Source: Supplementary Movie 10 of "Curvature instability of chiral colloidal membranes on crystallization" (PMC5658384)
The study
The authors use purified rod-like M13KO7 viruses (1.2 µm long, 6.6 nm wide) as colloidal building blocks. With the polymer PEG in solution, the rods line up side by side into sheets one rod-length thick. The authors ask how the shape of these sheets behaves as their packing changes between fluid and crystalline, which they control with PEG concentration and temperature. No living cells are filmed.

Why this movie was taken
It tests the role of rod handedness (chirality). The sheet is a mixture of two viruses of opposite handedness, M13KO7-Y21M and M13KO7 in an 8:2 ratio, which makes it much more weakly chiral than sheets of M13KO7 alone. Such mixtures were assembled with 18 mg/ml PEG and 178 mM NaCl. One sheet is seen face-on in a single panel. The grey relief look matches differential interference contrast (DIC), though the caption does not name the method; there are no colour markers. The printed clock runs from 00:00 to 00:42 (min:s), about 0.5 s per frame. Scale bar 10 µm.

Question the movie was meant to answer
What happens to the surface, edge and overall shape of a weakly chiral sheet under conditions meant to change its packing?

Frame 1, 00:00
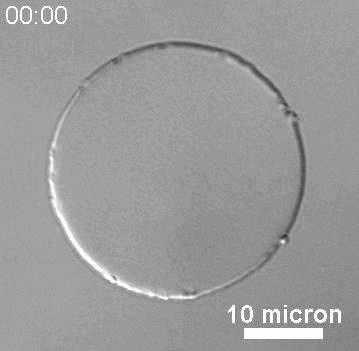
The sheet is a colloidal membrane of filamentous M13KO7-type phages standing side by side, one rod-length (about 1.2 µm) thick and here roughly 32 µm across, so it probably holds millions of viruses. PEG coils cannot fit between closely packed rods, and their osmotic pressure pushes the viruses together (depletion attraction). In fluid membranes of this kind, rods diffuse within the layer and edge tension rounds the sheet. Rods near the rim tilt and twist, lowering the cost of the exposed edge. Strongly chiral rods prefer one twist handedness; in this 8:2 mixture the two viruses' opposite preferences largely cancel. The experiment asks whether tightening the packing toward a crystal deforms the sheet even without strong chirality.

At the start the membrane is flat and nearly circular, the shape expected if edge tension has dominated. Its interior is even, with no visible folds or ripples, though one frame cannot show whether the rods are still fluid. The rim's change from bright to dark around the circle reflects DIC shear, not different rods. The edge is already imperfect: it carries small kinks, notches and a few compact knots. These may be defects where the edge twist changes handedness, common in weakly chiral membranes, or early edge buckling, or attached aggregates; later frames may help separate these.

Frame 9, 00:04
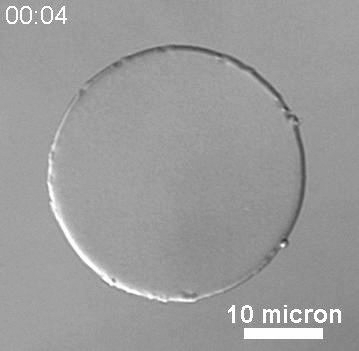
The membrane behaves like a fluid sheet over these four seconds: its face stays even, and its outline stays nearly circular at about 32 µm. The whole sheet shifts by less than half a micrometre without obvious rotation, so this is passive drift or stage movement rather than deformation. If the packing is tightening, it has not yet strained or textured the layer visibly.

The rim shows two behaviours. Its knots and notches keep their order and spacing, so trapped twist-reversal defects or attached aggregates probably hold them. Between those features the edge is alive: its position jitters by roughly 50 nm from one half-second frame to the next all around the sheet, and the displacement grows little over the following seconds, so small ripples appear and relax quickly. That is what thermal agitation does to a soft edge governed by line tension, and the fluid membrane filmed in the same study flickers by a similar amount. A rim stiffened all the way round is therefore unlikely at this stage. The pinned defects say little about the interior, because edge defects can be long-lived in fluid membranes of weakly chiral rods.

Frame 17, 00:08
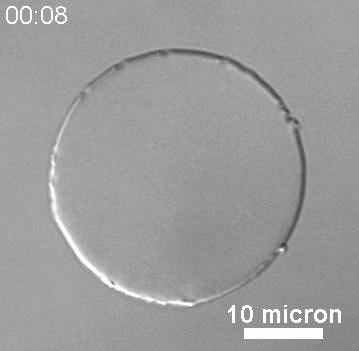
The membrane is probably at the start of crystallisation. By 00:08 a first faint grain appears on its otherwise even face, in specks a few micrometres across about 4 µm from the centre. Alone it barely rises above image noise, but it matches where a nucleus would show: a small patch of rods locking into a lattice changes height or tilt relative to the fluid around it. The authors' own description of this movie places nucleation at 7–8 s.

At the rim, the arc on the bright side between the kinked stretch and the small dark notch straightens progressively from about 00:06. By 00:08 it forms a shallow, facet-like segment roughly 6 µm long with a blunt shoulder at one end. The rest of the edge does not match this change, so the sheet's drift of under half a micrometre does not explain it. Edge tension alone would keep the arc round. Early ordering near this edge, a local tilt of the rim, or motion between pinned defects could each flatten it, and the face-on view does not separate them. The knots keep their order, and the edge between them still flickers as a fluid edge does.

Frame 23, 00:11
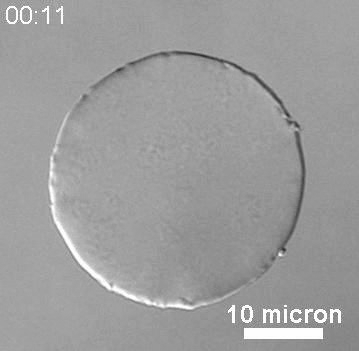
The membrane's crystalline phase appears to be growing across its face. The faint grain near the centre strengthens in place from 00:08 and stays at the same site in the sheet. From about 00:10 further grainy patches appear well away from it, several toward the bright-side rim and others toward the dark-side edge. The textured area rises from about a twentieth of the face at 00:09 to about a third at 00:11, with smooth layer between the patches. This patchy spread fits nucleation and growth of ordered rods into a fluid layer, probably from more than one site. The authors describe crystal growth as well developed at 11 s. Individual rods are not resolved, so grain stands in here for order: DIC responds to the small differences in height or tilt that ordering creates.

The rim becomes thinner and crisper at 00:11 as focus shifts, which adds contrast. Focus is not the whole cause, because the face stayed smooth earlier when the rim was almost as crisp.

The sheet remains flat and about 32 µm across with no ridge rising. In strongly chiral sheets of the same study, the growing crystal patch is already folded at a comparable stage.

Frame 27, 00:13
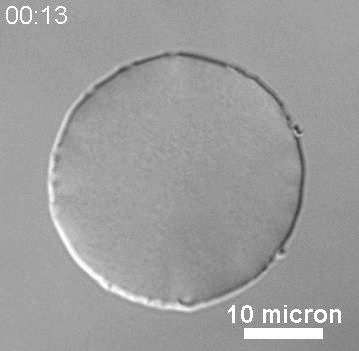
The membrane is changing at its edge as the crystal spreads. Grain still covers about a third of the face and begins to soften as the sheet moves through focus, shown by a broader rim with a paired bright-and-dark border. The loss of contrast is therefore no sign that the ordered patches are melting.

The edge flicker falls to roughly half its starting size by 00:13, which fits a rim that is stiffening as the rods behind it lock together, though blur also hides small ripples. The rim begins to straighten and to bend bluntly below the larger dark-side knot. Alternating bands reach a few micrometres inward from many rim notches, and a straight radial line appears near the top of the sheet. They may be shallow ripples or tilt spreading inward from a rim that no longer fits its interior, although halos around notches could look similar.

The sheet also narrows by about 0.15 µm in these two seconds. Denser crystalline packing would do this, but part of the change could come from focus. The layer stays flat, so the transformation is not folding it.

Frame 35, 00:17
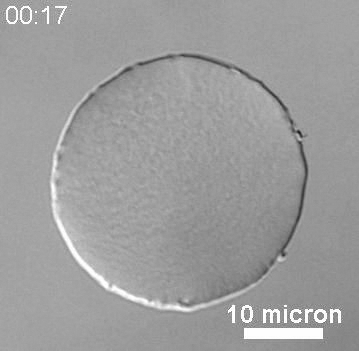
The membrane has probably finished crystallising by now. As focus returns from about 00:15, fine relief covers more than nine tenths of the face by 00:17, where patches with smooth gaps were seen at 00:11. Its grains can now be matched from frame to frame and simply ride along with the sheet, whereas a fluid layer would reshuffle them. The returning focus reveals this relief but does not create it, since the face was smooth early in the movie at a similar rim sharpness. The authors put the end of the transformation at 16 s.

The rim has stiffened too. Its frame-to-frame flicker is about a third of what it was at the start, roughly 15 nm, the drop expected when a fluid edge becomes solid-like. The blunt corner below the larger dark-side knot is now distinct, and fine comb-like striations run inward from the arc beside the small knot, which would fit shallow edge ripples.

The sheet is about 0.25 µm narrower than at 00:00, a loss of about 1.5% in area that fits denser packing. It also turns by about a degree. No fold or ridge has formed, so this weakly chiral layer orders while staying flat.

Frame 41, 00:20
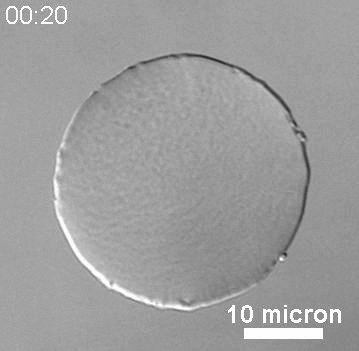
The membrane keeps its relief in place, as a solid layer would. The grains seen at 00:17 are still recognisable at 00:20 once the sheet's small turn, a little under one degree, is allowed for. In the bright-side half many are drawn into wavy streaks a micrometre or two long, some joining in shallow arcs toward the centre. This pattern could record strain left between ordered patches or shallow ripples of the crystal. The display is directional, so DIC may exaggerate the alignment.

Some flicker remains over the fixed pattern. The authors report that rods in their solid membranes still tilt and protrude lengthwise, which would modulate the relief without moving rods sideways.

At the rim, the comb-like striations beside the small dark-side knot weaken by 00:20 without disappearing. The larger dark-side knot loses its outward spur and lies more along the edge, suggesting a flexible attached aggregate or a small twisted segment. The other knots keep their order. The diameter does not change further over these three seconds, so the contraction seems to be over, and no large fold has formed.

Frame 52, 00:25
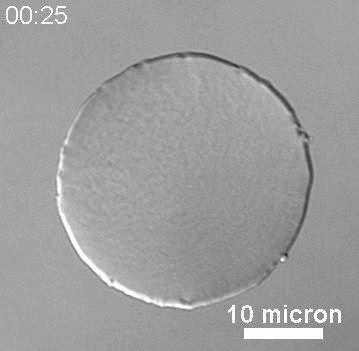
The membrane moves as one solid piece. From 00:20 to 00:25 its rim corners, notches and knots turn together by about one degree, and the fine relief inside turns with them, so that most of the same grains and streaks can be found again. In a fluid sheet, lateral diffusion would have rearranged such relief over these five seconds. The shared turn therefore supports a layer whose rods are locked to their neighbours all the way from the centre to the edge.

The relief loses a little contrast, and the long arcs in the bright-side half read as shorter, more irregular streaks. The rim broadens slightly over the same seconds, so focus, together with residual tilting of individual rods, probably accounts for this rather than any loosening of the packing.

The larger knot regains a small outward tip, consistent with a flexible appendage. The straight radial line near the top of the sheet persists and turns with the rim, so it belongs to the layer and may be a shallow crease or a boundary between ordered patches. The diameter does not change further, and no large-scale buckling has followed the ordering.

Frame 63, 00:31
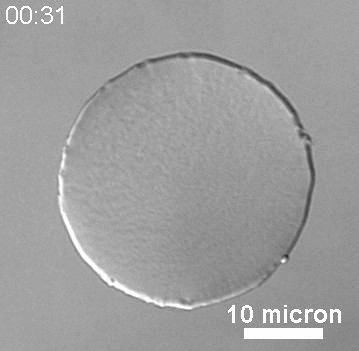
The membrane holds a slightly polygonal outline that no longer changes. On the dark side, the stretch below the larger knot meets its neighbour at a blunt outward corner, which keeps the same angle from 00:25 to 00:31, about ten degrees sharper than a smooth circle would give. Edge tension would round such a corner within seconds in a fluid sheet. Its persistence fits a rim held by solid packing behind it, perhaps at a trapped reversal of edge twist, which forms outward points in other weakly chiral membranes.

The face tells the same story. Its relief at 00:31 largely matches that at 00:25 after a turn of less than a degree, so the pattern is stored in the layer and only flickers around a fixed average. Faint striations again run inward from the dark-side rim near the corner, modest support for shallow ripples there.

The sheet drifts by about a quarter of a micrometre and its diameter stays near 32 µm. The ordered layer therefore remains flat, without the ridges that crystallising chiral sheets of this study develop.

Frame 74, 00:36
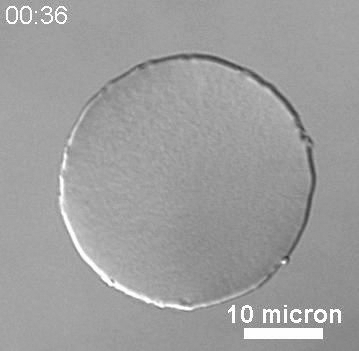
The membrane stays in its solid-like state with no new event. Its nearly circular, faintly polygonal outline is unchanged: the blunt corner below the larger dark-side knot keeps its angle, and the gentle wave in the rim between that knot and the top of the sheet keeps the same bends it had seconds before. Edge flicker remains about a third of its level in the first seconds, so thermal agitation can no longer reshape this rim visibly.

Across the interior, the same pattern of grains and streaks persists from 00:31 to 00:36 while its contrast declines slightly. The decline is gradual and shared over the face, and the rim is also a little broader than at its sharpest, so slow defocus is the likeliest reason. A melting crystal would instead lose its pattern and regain an agile edge, and neither is seen. Striations still run inward near the persistent corner and beside the small knot, consistent with shallow edge rippling.

The sheet drifts by about 0.2 µm without further contraction or folding. Its packing has roughened the face and fixed the rim without buckling the whole membrane.

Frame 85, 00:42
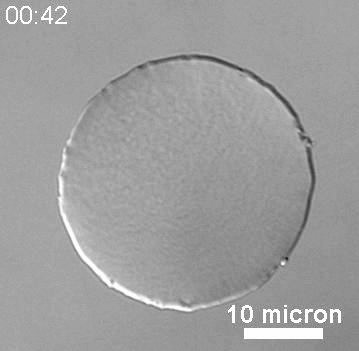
The membrane ends the movie whole, flat and about 32 µm across, with its relief and rim corners still fixed. When the rim thins around 00:39 the interior grain gains contrast, and it softens again by 00:42, as expected when focus moves across a standing pattern. The grains themselves match those of 00:36, and those of 00:17 can still be recognised once the sheet's turn of about three degrees is undone. Relief that lasts for 25 seconds and turns with the edge is hard to reconcile with a fluid layer, so the rods are probably locked in a crystal.

The comb-like striations beside the small dark-side knot are clear again around 00:39. They have stayed at this place since about 00:16, varying with focus, so they probably are shallow ripples of the rim. A crystal that shrinks inside a rim keeping its length could produce them.

Weak chirality does not keep the face and edge perfectly smooth, yet no large fold has formed. A likely reason is that rods with little preferred twist pack into a lattice without the frustration that would push a strongly chiral sheet out of plane. Lattice order itself is not resolved here.

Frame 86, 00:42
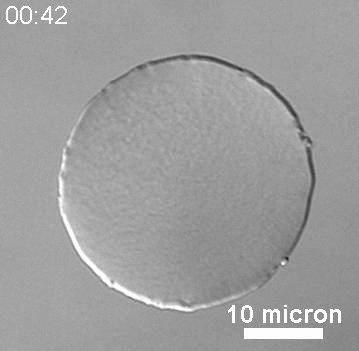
The membrane does not visibly change in this last step, which is under a second long. The rim's corners, notches and knots all stay in place, and the comb-like striations beside the small dark-side knot remain. Most of the face's grains and streaks also match between the two frames, with a little flicker from image noise and probably from tilting or lengthwise protrusion of single rods.

The contrast with the opening seconds is clear: then the face was smooth and the edge flickered; now the relief is fixed and the edge hardly moves. That pair of changes is the best evidence in this movie that the sheet passed from fluid to solid while staying flat. Several rim knots and notches were already present in the first frame, so crystallisation did not create those, whereas the blunt dark-side corner and the fine relief came with it.

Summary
PEG's osmotic pressure pushes the rod-like viruses side by side into a colloidal membrane one rod-length thick. Mixing viruses of opposite handedness weakens the preferred twist of the rods. At 00:00 the membrane was fluid-like: flat, nearly circular, about 32 µm across, with an even face, a flickering edge and several knots and notches already on its rim. Around 00:08 a faint grain appeared about 4 µm from the centre. It grew, other patches joined it, and about a third of the face was textured by 00:11. Defocus dimmed the view from about 00:13 to 00:15; by 00:17 relief covered more than nine tenths of the face. Over the same period edge flicker fell to about a third, the sheet narrowed by about 0.25 µm (1.5% in area), and a blunt rim corner formed below the larger dark-side knot. From then to 00:42 the relief, corner and comb-like striations stayed fixed, changing mainly in contrast with focus. Rim features turned by about 6° in all, and from 00:17 the interior turned with them. The membrane never folded.

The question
This weakly chiral membrane appears to crystallise by nucleation and growth between about 00:08 and 00:16, and stays flat and nearly round while doing so. The authors' description of this movie gives the same times (nucleation at 7–8 s, complete by 16 s). Its surface gains only fine, fixed relief, and its edge becomes slightly polygonal and stiff. In the same study's movie of a strongly chiral sheet crystallising from one nucleus, the growing patch folds and parts of the rim leave the focal plane. Large-scale buckling is therefore probably tied to chirality and is not an inevitable result of crystallisation. The limits are that individual rods and the lattice are not resolved, what triggered the change is not visible, one sheet is shown, and focus shifts during the transition.

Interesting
1. The relief stays recognisable for 25 seconds and turns with the rim by about three degrees. The layer is probably turning as a solid disc, through Brownian motion or flow. I am confident of the shared turn, less so of its cause. Sparse fluorescent rods would show directly when lateral diffusion stops.

2. Grain appears at several separate places by 00:11. There may be several nuclei, or one front seen unevenly through focus. Confidence is moderate. Fast imaging at fixed focus would count nuclei and show whether lattice boundaries remain flat where patches meet; the radial line near the top of the sheet, visible from about 00:13, could be one.

3. The sheet shrinks slightly while striations and a corner persist at the rim. The edge may be a little too long for the crystal it borders. Confidence is low, because focus affects the measured width. Polarization microscopy would map edge tilt and twist, and confocal side views would give the ripples' height.

